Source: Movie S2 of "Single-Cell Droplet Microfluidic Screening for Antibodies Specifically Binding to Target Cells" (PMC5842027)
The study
The authors put antibody-secreting mouse hybridoma cells together with target leukaemia cells (K562) into tiny water-in-oil droplets and sort the droplets by fluorescence, according to whether the secreted antibody binds the target cells.

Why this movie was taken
Cells obtained after sorting have to be handled one by one for later culture or sequencing. The movie shows a semi-automated setup for this: a tubing connected to a syringe pump is immersed in a dish of cells on a microscope. The stage and the tubing can be moved, and the pump can draw in or release preset volumes (below 1 µl). It is a single-panel colour camera view with no fluorescent marker described; the orange tint is not explained. Which hybridoma line is in the dish is not stated. Recorded at 20 frames per second; the printed clock runs from -15650.4 ms to 0 ms (about 15.7 s). No scale bar is visible in the frames seen.

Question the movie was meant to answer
How do the tubing and the cells move relative to each other, and what happens to individual cells near the tubing opening?

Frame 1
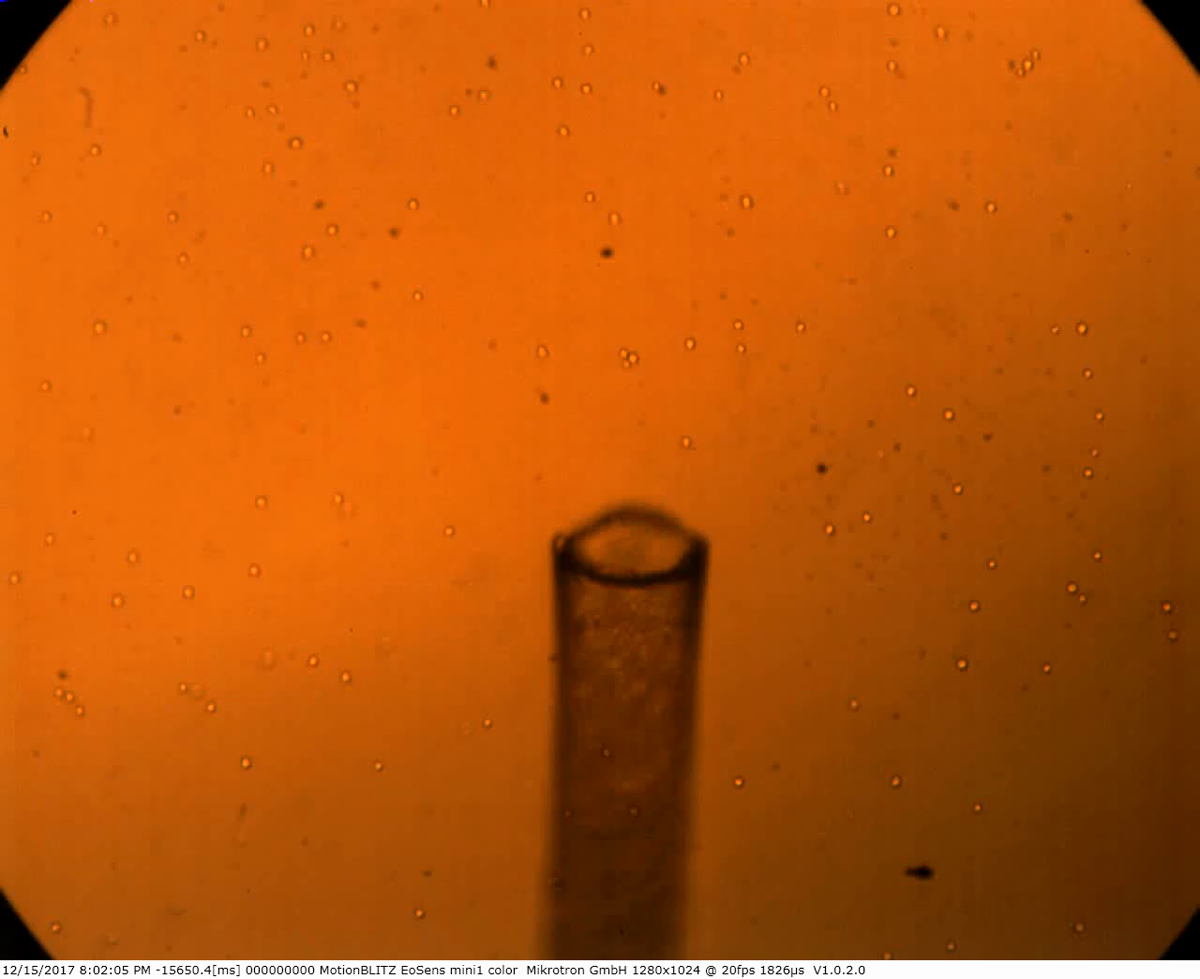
The cells in this dish are probably mouse hybridomas, antibody-secreting fusions of a B cell and a myeloma cell, although the line is not stated and K562 cells could look similar at this magnification. Hybridomas are known to grow in suspension or only loosely attached, so gentle fluid drag should be able to lift one. In open medium their secreted antibody diffuses away and mixes. Droplets keep each antibody with its producer during sorting, but once released, a cell must be physically isolated to preserve the link between that antibody and its genes. The tubing is meant to do this: the stage brings a cell to its mouth, and the pump draws in or expels less than a microlitre.

At this moment the cells lie scattered, mostly singly with a few pairs and small clusters. They are round and refractile, with no visible spreading, consistent with intact suspension cells, though shape alone does not prove viability. The darker specks lack this refractile look and may be dirt in the optics, debris or out-of-focus material; one frame cannot tell these apart. The opening spans roughly ten cell diameters, so selectivity must come from spacing and small volumes rather than a tight fit. One bright body sits at its rim; others overlap the shaft, either inside or beneath it. A single frame cannot show whether fluid is flowing.

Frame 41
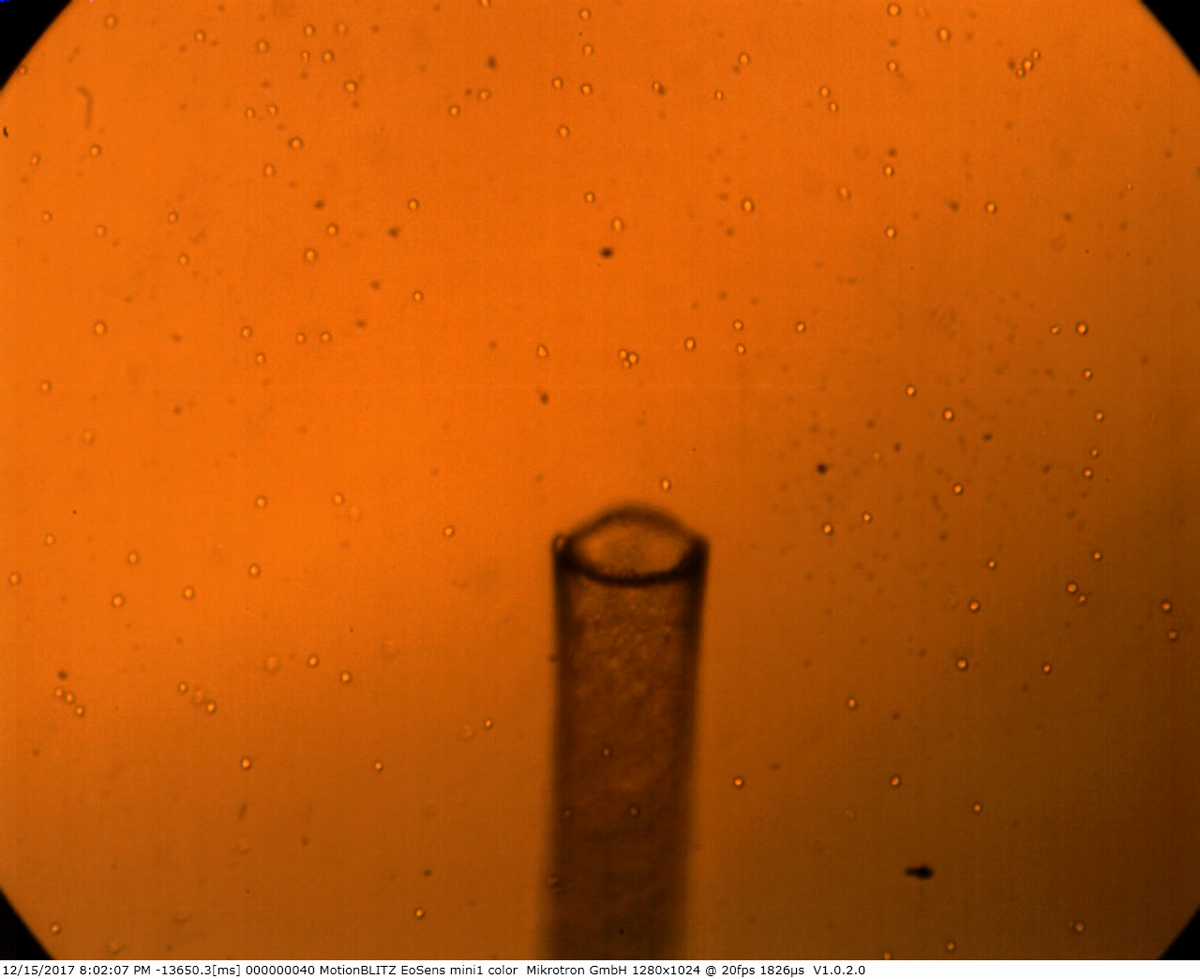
The pump is probably drawing medium into the tubing, and one cell just in front of the mouth is being carried along. It travels about three to four cell diameters toward the rim in two seconds and speeds up steadily, while the tubing and most cells stay put, so stage motion cannot explain it. Acceleration fits suction, because fluid converging on an opening moves faster as it nears. The cell stays round throughout, with no sign of crawling, which would be far too slow anyway.

The nearby triplet does not move, although a few single cells farther out creep slightly toward the mouth. Distance alone therefore does not decide which cells respond. The still ones have probably settled or lightly stuck to the dish floor, where flow is slowest, whereas the moving cell may be unattached or higher in the medium. The bright body on the rim also stays in place, so it is probably stuck there. The approaching cell has not yet entered.

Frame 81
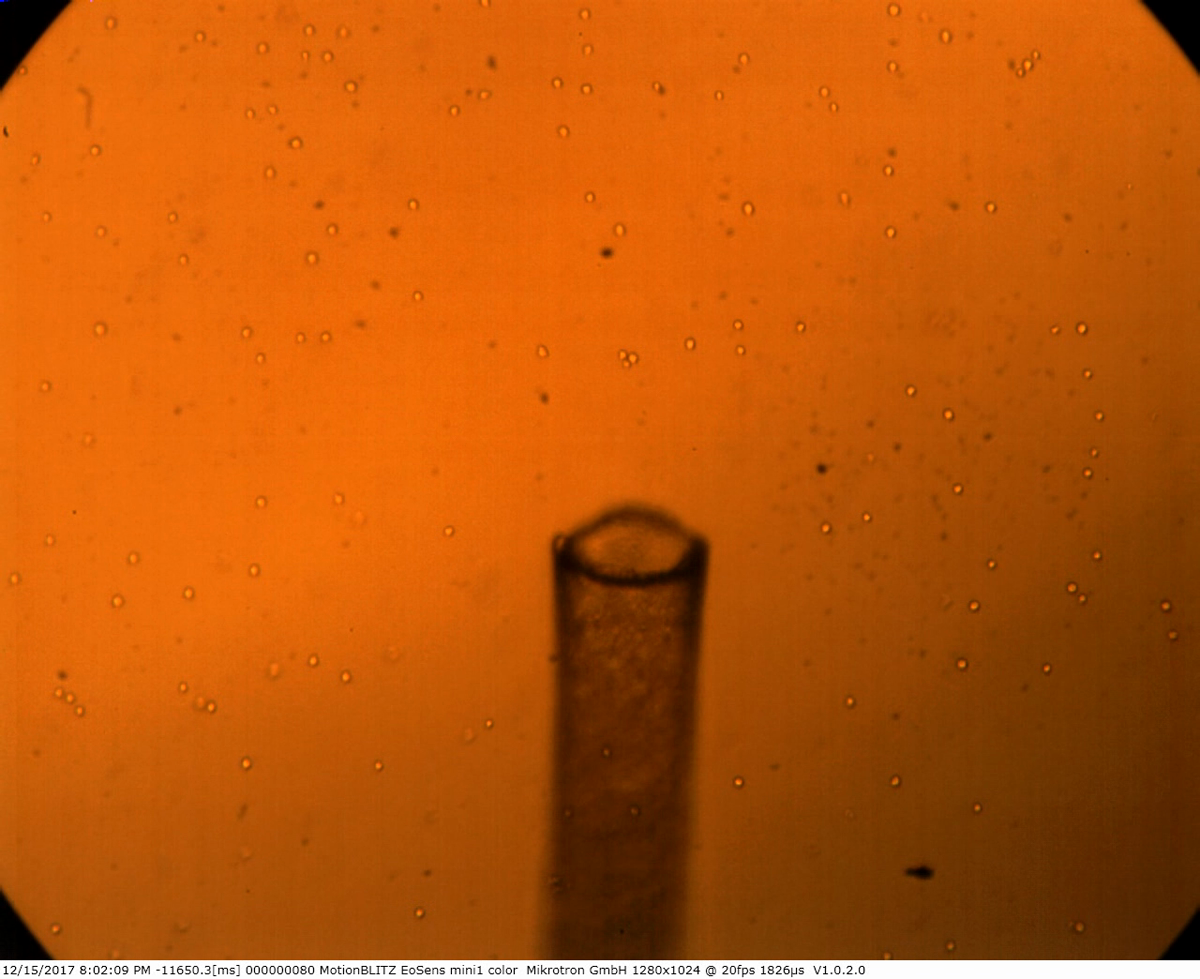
The suction has now captured the loose cell and is carrying it up the tubing. The cell reaches the rim within about 0.4 s, is briefly lost against the dark edge, and crosses the opening between about 0.8 and 1.2 s into the interval. It passes behind the near rim, then continues along the dark shaft as a very faint moving trace, at an almost constant thirteen cell diameters per second. By the end it lies about nine diameters inside. A steady speed is what medium drawn along a tube of uniform bore should give, after the acceleration in the converging flow outside. It looks round up to the rim, and an opening this wide should not squeeze it, but survival cannot be judged here.

The triplet and most single cells nearby stay put, so only this cell is seen to enter, which is what later culture or sequencing of one antibody producer requires. A few farther cells shift by less than a cell diameter toward the mouth from different directions, including one beside the shaft, which strengthens the case for inflow over general drift. The immobile neighbours are probably held by weak contact with the dish floor, where flow is slowest; in a pipette assay on monocytes, cells on one surface needed widely different suction to lift (PMC4208850).

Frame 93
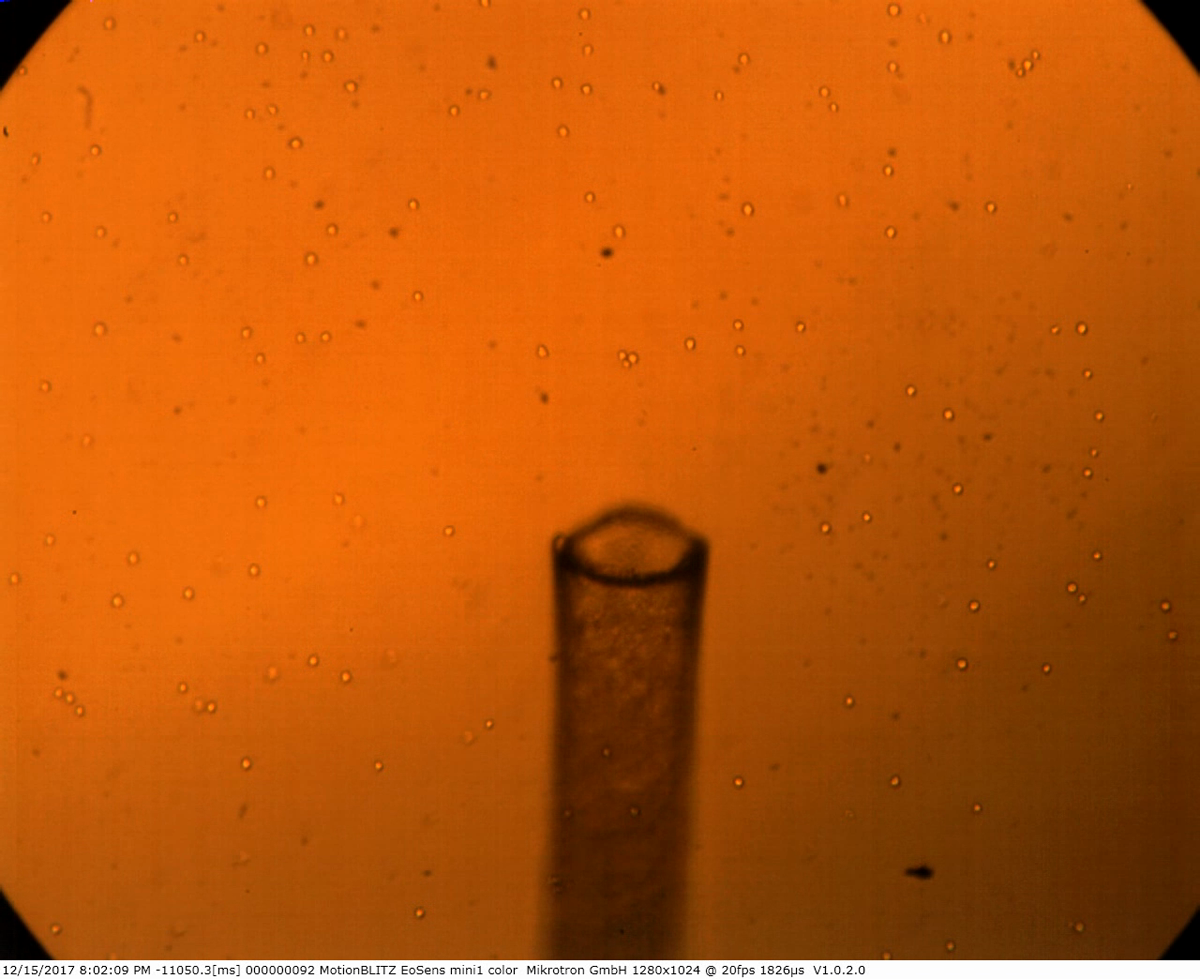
The pump is still drawing medium in over this 0.6 s, although little seems to move. The loose cells farther out keep creeping toward the mouth, by at most about a sixth of a cell diameter, which is roughly the rate they had during the capture, while settled cells nearby show no such drift. The captured cell has left only a very faint trace inside the shaft, but that trace continues inward at about the same speed as before and ends some eighteen cell diameters from the mouth. The inflow has therefore not visibly stopped after the cell entered, so the cell is being stored well away from the opening, where it is less likely to be lost when the tubing moves.

No further cell enters. The triplet, the single cells around it and the bright body on the rim all hold their places, so the continuing suction is too weak, or their contact with the dish floor too firm, to lift them. The capture is thus not followed by a visible stream of other cells, which would mix antibody producers in one sample.

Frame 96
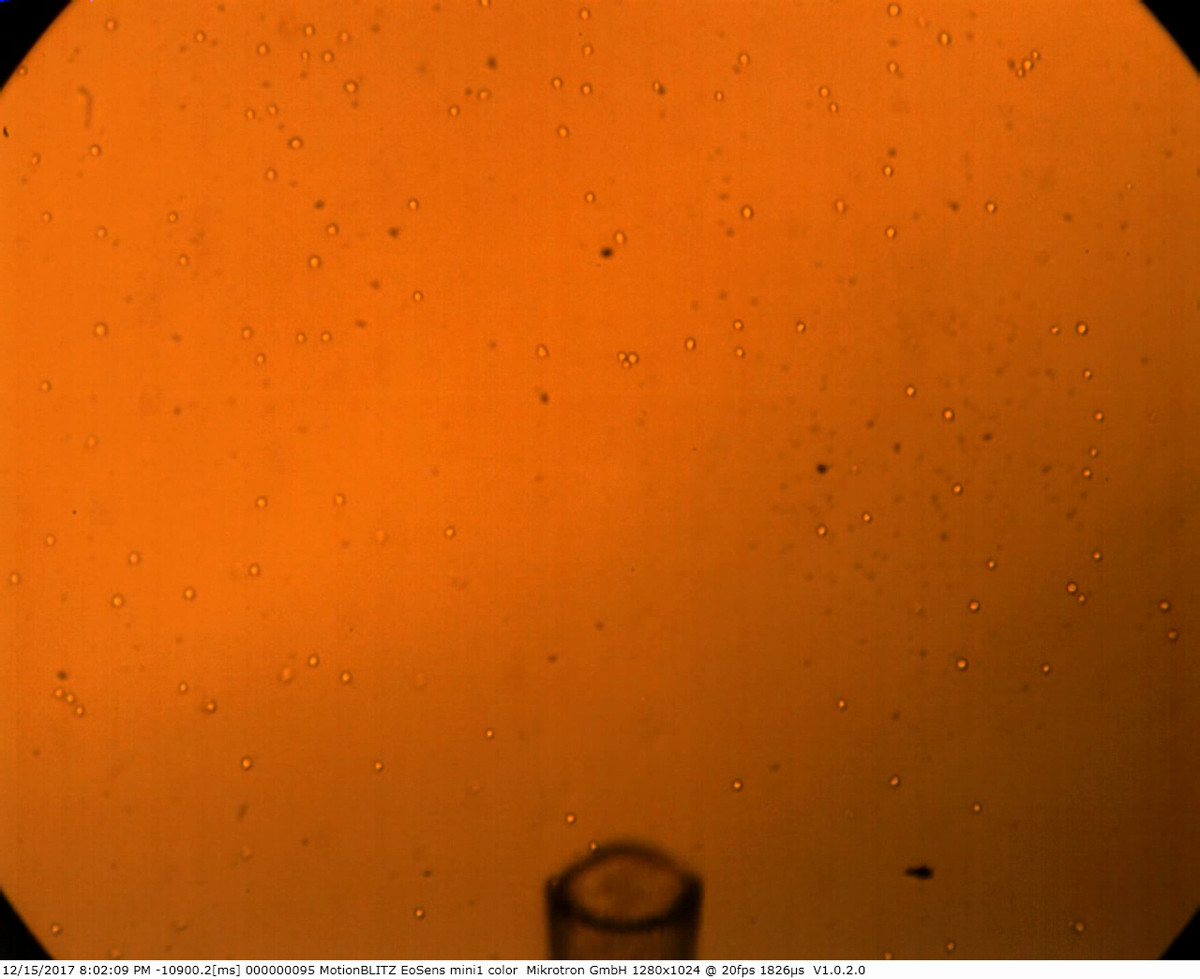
The tubing is pulling back with its sample, and the medium follows it. Its mouth retreats more than two opening widths in 0.15 s, accelerating, while most dish cells hold position, so the tubing moved, not the stage.

The retreat drags loose cells. Three single cells had lain over or under the shaft; they stayed put as the tubing first moved, so they were outside the lumen. One at the shaft's edge barely moves. One of the other two is swept along and left just outside the mouth, up to about eight cell diameters from its start. The remaining one is no longer visible: it may be hidden by the dark rim or dragged out of view, and entry into the tubing is not excluded. To the side, blurred cells shift toward the tubing's path, some several diameters, whereas most sharply focused ones scarcely move. If the blurred cells are higher in the medium, this supports the earlier idea that floor-level cells are shielded by slow flow, perhaps also by weak adhesion.

The bright body on the rim travels with the tubing, so it is stuck there and could contaminate the sample if it is a cell. No cell is seen leaving the mouth, and the captured one lay far up the shaft, now outside the field.

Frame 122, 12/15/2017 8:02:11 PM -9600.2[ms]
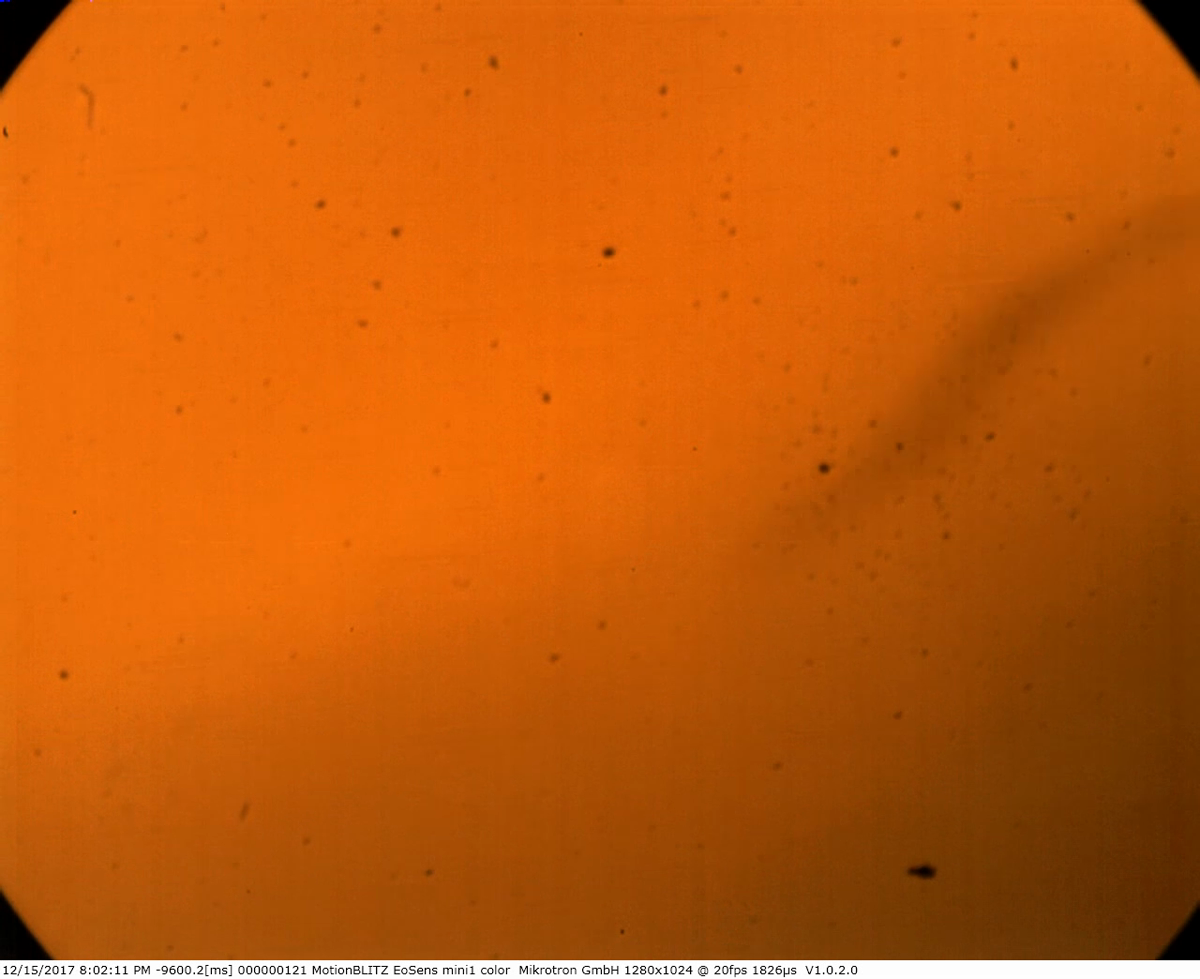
The collection phase has ended: the tubing leaves the field almost at once, and the stage then carries the whole cell population away. Before that, the wake dies out quickly. A few cells beside the tubing's path finish shifting by up to about two cell diameters, then nearly stop, as expected when viscous drag stops a cell almost as soon as the medium slows. Cells dragged out beside the mouth stay behind in the dish, so they were never in the sample.

The light across the dish drifts for about 0.2 s, then jumps back at -10550 ms and stays at a new level, brighter by a few per cent over the cells on one side and dimmer on the other, while the cells hold their places. This is probably the liquid surface being pulled and springing free as the tubing leaves the medium, so the picked cell is probably now isolated in a hanging column of fluid.

The stage starts only afterwards. By about -10050 ms, every visible cell is a short, parallel streak, and by the last frame none remain. Such uniform motion means the dish is being moved, not that the cells are flowing or dying. The blurred dark band now visible is probably a dish or well edge, or a meniscus. The dark specks do not move with the cells, so they are mostly dirt in the optics.

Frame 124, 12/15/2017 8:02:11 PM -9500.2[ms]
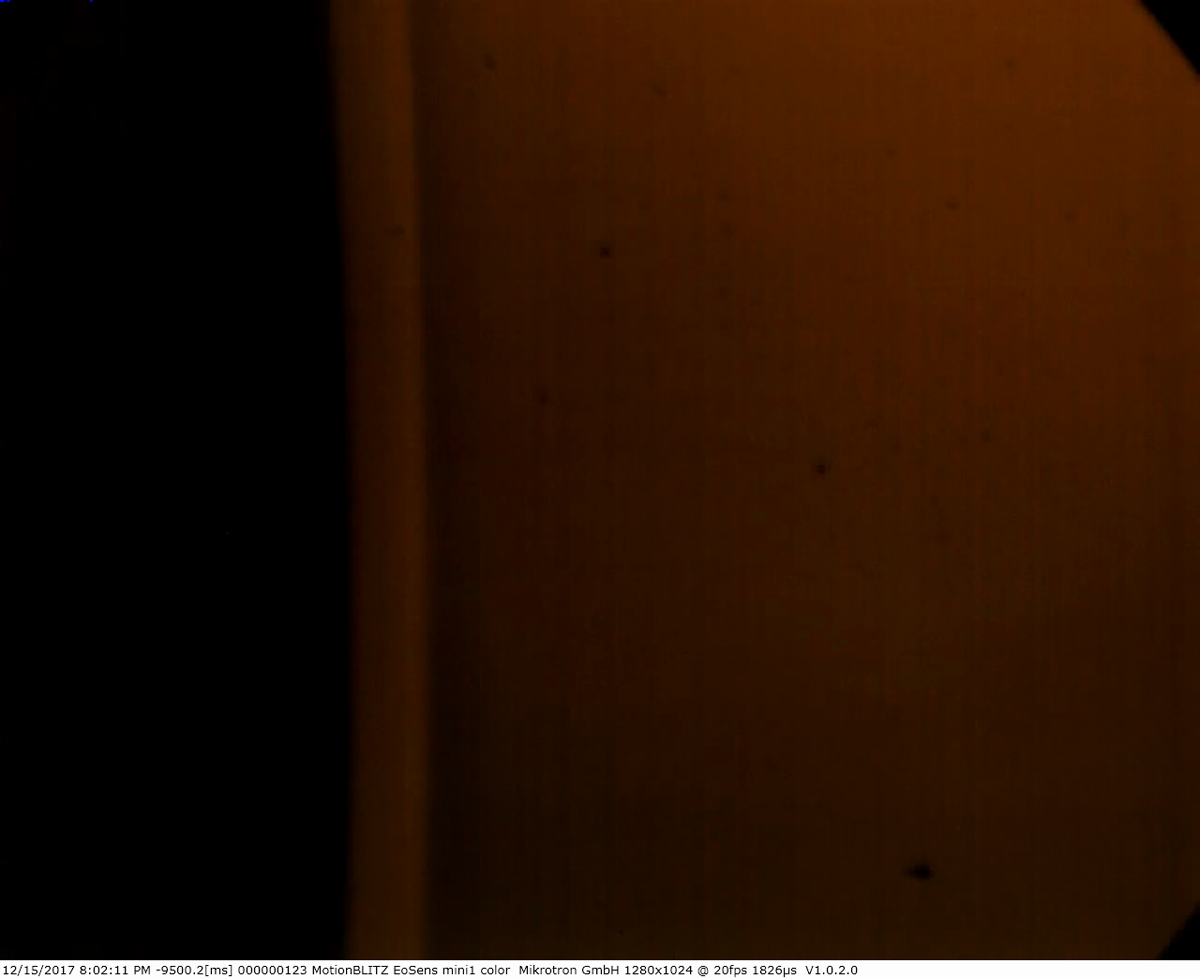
The cell population is now out of view, and what crosses the field is probably the wall of its dish or well, so the picked cell is being separated from its neighbours by a solid barrier. An opaque edge enters at -9550 ms and has swept across most of the field 50 ms later, leaving a narrow lit strip and a dim region behind it. This is the stage still travelling fast, and the darkening is blocked light, not a change in any cell. The blurred band in the previous frame was therefore more likely the curved liquid surface near the wall than the wall itself.

No cell or tubing is visible. If the captured cell is still in the tubing, it is probably suspended in a tiny volume of medium, and a transfer this brief should matter little to its physiology. The specks keep their places as the wall passes, which confirms they are dirt in the optics.

